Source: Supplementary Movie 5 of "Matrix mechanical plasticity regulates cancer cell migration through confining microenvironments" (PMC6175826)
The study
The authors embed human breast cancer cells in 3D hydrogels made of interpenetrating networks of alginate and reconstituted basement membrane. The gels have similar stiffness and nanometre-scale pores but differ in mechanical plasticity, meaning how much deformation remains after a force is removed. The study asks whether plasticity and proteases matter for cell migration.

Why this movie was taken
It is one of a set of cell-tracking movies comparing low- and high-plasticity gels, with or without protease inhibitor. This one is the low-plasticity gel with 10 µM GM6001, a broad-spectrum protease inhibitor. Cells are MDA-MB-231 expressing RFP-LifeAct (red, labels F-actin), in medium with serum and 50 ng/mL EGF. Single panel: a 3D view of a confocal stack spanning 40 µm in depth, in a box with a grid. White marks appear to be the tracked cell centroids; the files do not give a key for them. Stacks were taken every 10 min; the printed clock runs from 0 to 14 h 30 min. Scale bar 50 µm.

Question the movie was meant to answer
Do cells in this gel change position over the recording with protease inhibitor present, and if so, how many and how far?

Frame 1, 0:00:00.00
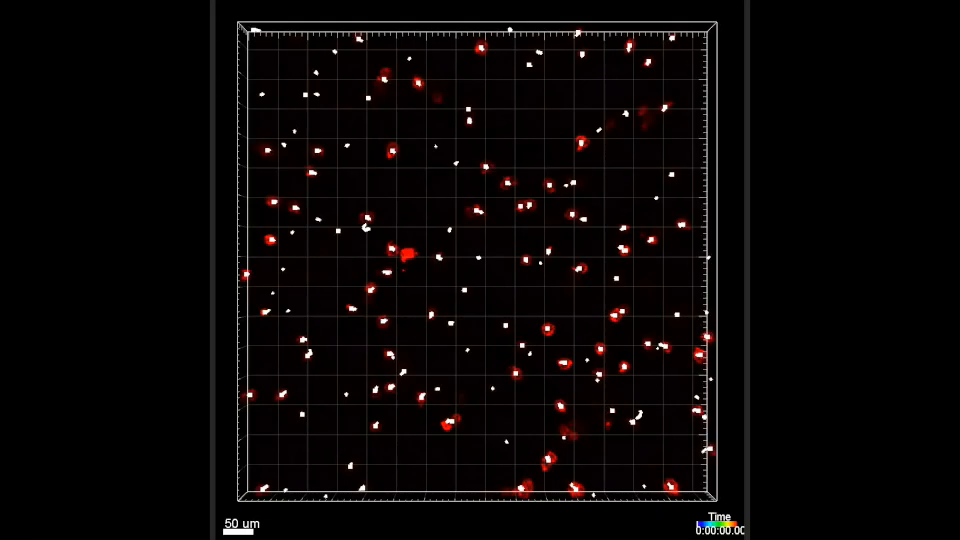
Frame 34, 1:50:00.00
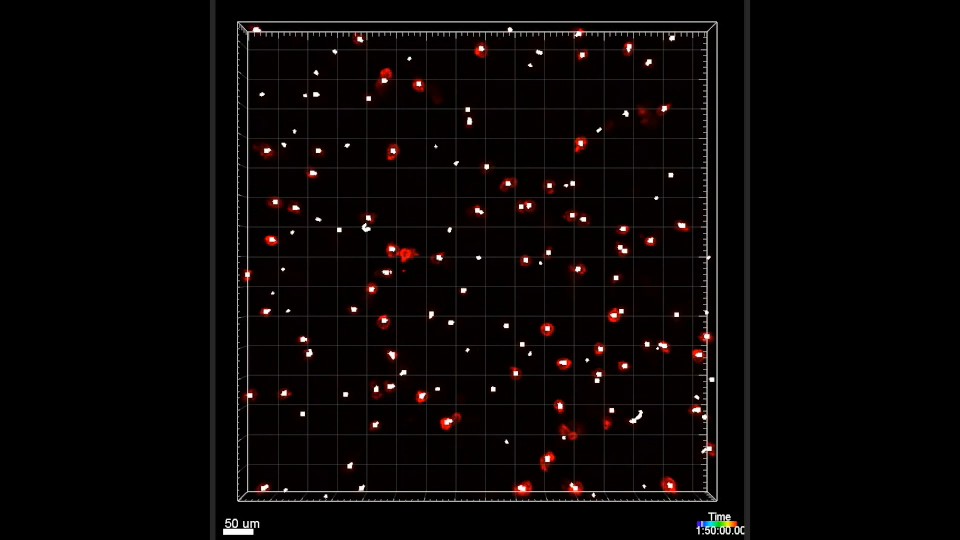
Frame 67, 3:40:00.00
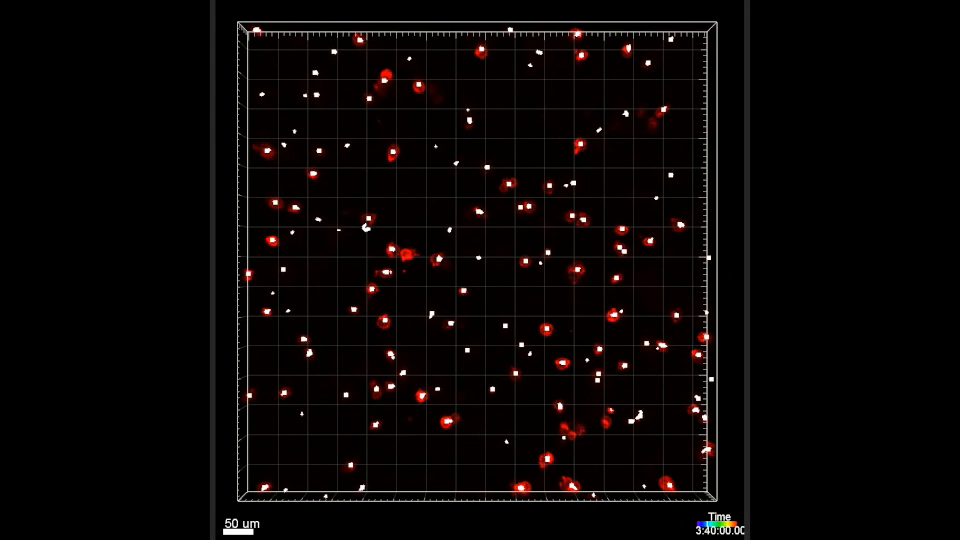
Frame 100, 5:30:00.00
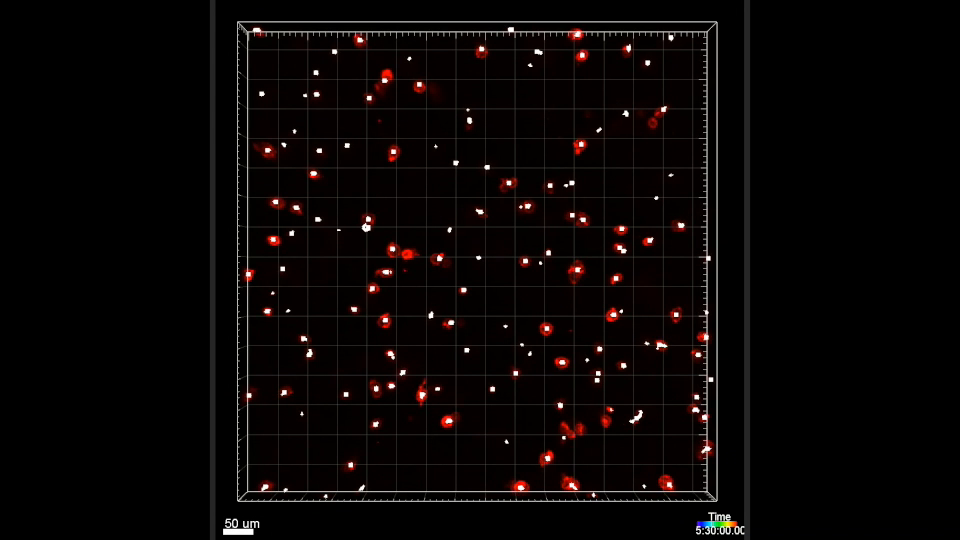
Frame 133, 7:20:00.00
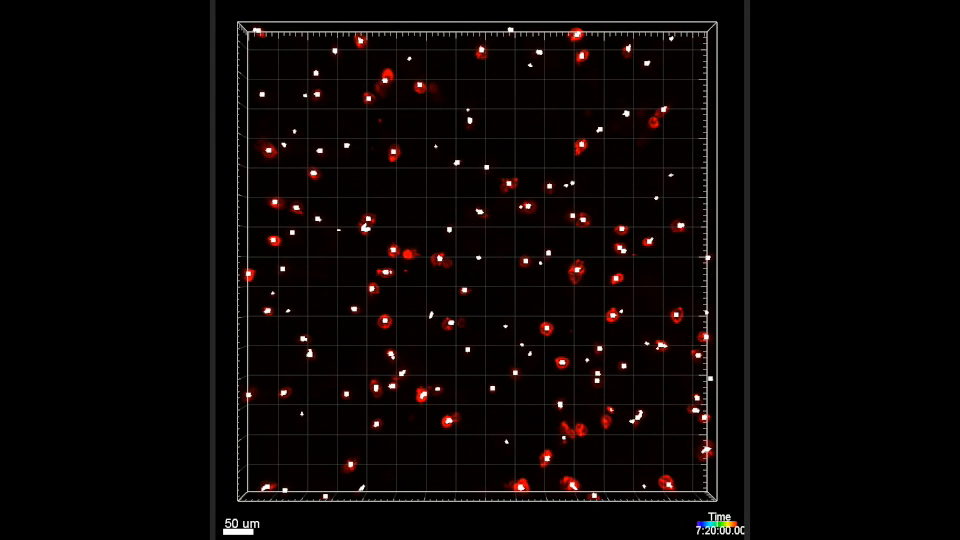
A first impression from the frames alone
One cell may reuse the same pole for protrusions from the start of the movie. Frames: the notes record a short spike at 5:20-6:20 and a persistent one from about 8:10-8:20. The close-ups also show small LifeAct projections or spots just beyond the same pole at about 0:20, 0:40, 1:30 and 2:50, faint or absent in between. The long process on the opposite side appears once and is withdrawn. Inference: this pole may hold a local weak spot, a softened or ligand-rich patch, or a retained adhesion, so that a transient protrusion finally becomes stable. If so, a gel with low bulk plasticity could carry a local memory of repeated pushing, although the body still does not advance.

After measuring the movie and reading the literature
Trapped cancer cell keeps re-extending one spike
In a gel that barely keeps dents, one trapped breast cancer cell put out and lost a small spike at the same spot at least three times before keeping it for the last six hours; the paper already plots such in-and-out pulsing, and this movie cannot show whether the gel "remembers" the push.

What cannot be tested comes first. The idea that the gel remembers pushing needs a marker in the gel, or a cell that turns so that its pole and the gel site part company. This movie has neither.

What is seen is one round, stationary cell with a spike on its lower side. Over 88 time points the spike is present, lost and regained. Five episodes hold across thresholds from 10 to 18, the last running from 8:10 to the end; weaker flickers depend on the threshold. The longest absence is 90 to 140 minutes. Each return falls within about 2.5 µm of the same place. A longer process on the opposite side appears once. Sideways drift is negligible, and the spike does not follow the brightness of 41 other cells. Slow depth drift may help the late lasting phase, since many objects brighten.

Across cells, a protrusion that restarts after at least 20 minutes lies near the last one in 15 of 25 restarts here, 27 of 51 in the low-plasticity vehicle movie and 23 of 45 in the high-plasticity movie, against 12-14% for random angles. That comparison flatters memory. Against each cell's own other protrusions, the expectation rises to 37%, 44% and 32%. So much of the reuse is a standing preference for certain angles, as cell shape or a fixed pole would give. After 30 minutes or more, neither low-plasticity movie shows a measurable excess (6 of 14 and 11 of 25); the high-plasticity movie still does (16 of 35, against 29%). That difference leans towards the gel idea in plastic gels and away from it here, but rests on one field per condition and no formal comparison.

I favour a protrusion extending on and off from a fixed pole of the cell, about 60%. A local gel change, a ligand-rich patch and a depth effect share most of the rest.

The paper already shows low-plasticity actin spots at constant poles (Fig. 3a) and oscillating protrusions (Fig. 3e, Supplementary Fig. 7d). Its bead data give a maximum displacement around stationary low-plasticity cells (Fig. 4f), not what remains after retraction; lasting densification is shown in the high-plasticity gel (Fig. 4g). Positional reuse over seconds is known in amoeboid cells, and cycling at fixed ends in 3D. What is left as new is one cell whose flickering spike became lasting, cause untested. Whether other cells do this was not counted.

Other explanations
Residual gel deformation or weak spot made by repeated pushing (first reader), about 12%. For: late lasting phase after repeated episodes; the clearer excess at >=30 min is in the more plastic gel, which goes in this idea's favour though movies were not compared formally; Fig. 4f shows beads around stationary LP cells moving about 0.5 µm at most on average, not significantly less than HP, so LP gel is deformed. Against: no beads here; Fig. 4f gives maximum displacement, not what remains; LP shows no excess at >=30 min.
Pre-existing ligand-rich or soft patch, or retained adhesion, about 13%: predicts a fixed site and fits the standing angular preference; untested.
Depth or projection effect, about 12%: spike swinging in depth, or slow depth drift helping the lasting phase. Against: 10-20 min steps uncorrelated with other cells.
Debris or another cell, about 3%: signal joins the body and recurs at the same x.
Detector bias from cell shape or neighbours: shown to carry a large part of the population figure; it does not affect the direct reading of the target cell.

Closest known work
Nearest: PMC6175826 (source, opened): same cells and gels, oscillating LP protrusions at a fixed pole. Left as new: only the 6 h lasting phase in one LP cell, and a count of restart angles.
PMC7877599 (opened): Dictyostelium pseudopods restart at the previous position, memory about 20 s, attributed to the cell's actin machinery; also said to occur in neutrophils, mesenchymal stem cells and a fungus. Same idea of positional reuse; differs in cell, setting and time scale.
PMC9395190 (opened): cells in 3D cell-derived matrix, including non-migrating ones, cycle at both ends over minutes. Same: repeated cycles at fixed ends; differs in matrix and period.
PMC8786978 (opened): model of repeated invadopodium elongation and retraction.
PMC9523704 (opened): stepwise protrusion force, 30 s to 6 min; no site reuse in the passages read.
PMC7451915: not available.

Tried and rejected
My first draft leaned on uniform chance (12-14%); the same-cell comparison shows that this overstated memory. Shuffling angles within cells (without the absence rule): here 29 of 49 against 18.5 expected, LP vehicle 48 of 90 against 41.3 (p 0.027), HP 44 of 95 against 28.0; short flicker inflates these.
Measured against my reading: (a) no excess at >=30 min in either LP movie; (b) with uniform chance at >=30 min, this movie 7/15 (5/12 without the target), LP vehicle 7/22 with interval -0.01 to 0.40, HP 12/30; (c) the strict detector scores the target itself only 2 of 4 restarts (0.5 expected) at >=20 min, 2 of 3 at >=30 min, because the opposite process intervenes; (d) return beyond 3 h: 0 of 4 here, 2 of 7 LP vehicle, 1 of 5 HP; (e) brightening over time; (f) 2 false events in 40 empty rings.
Dropped: the claim that reuse is equal in LP and HP (at >=30 min it is not clearly so), a memory fading over 1-3 h, the first detector, permutation p values of a check, automated tip length. By eye, LP vehicle cell (631,126) and HP cell (320,230) blink at one site; LP+GM cell (374,288) is weak.

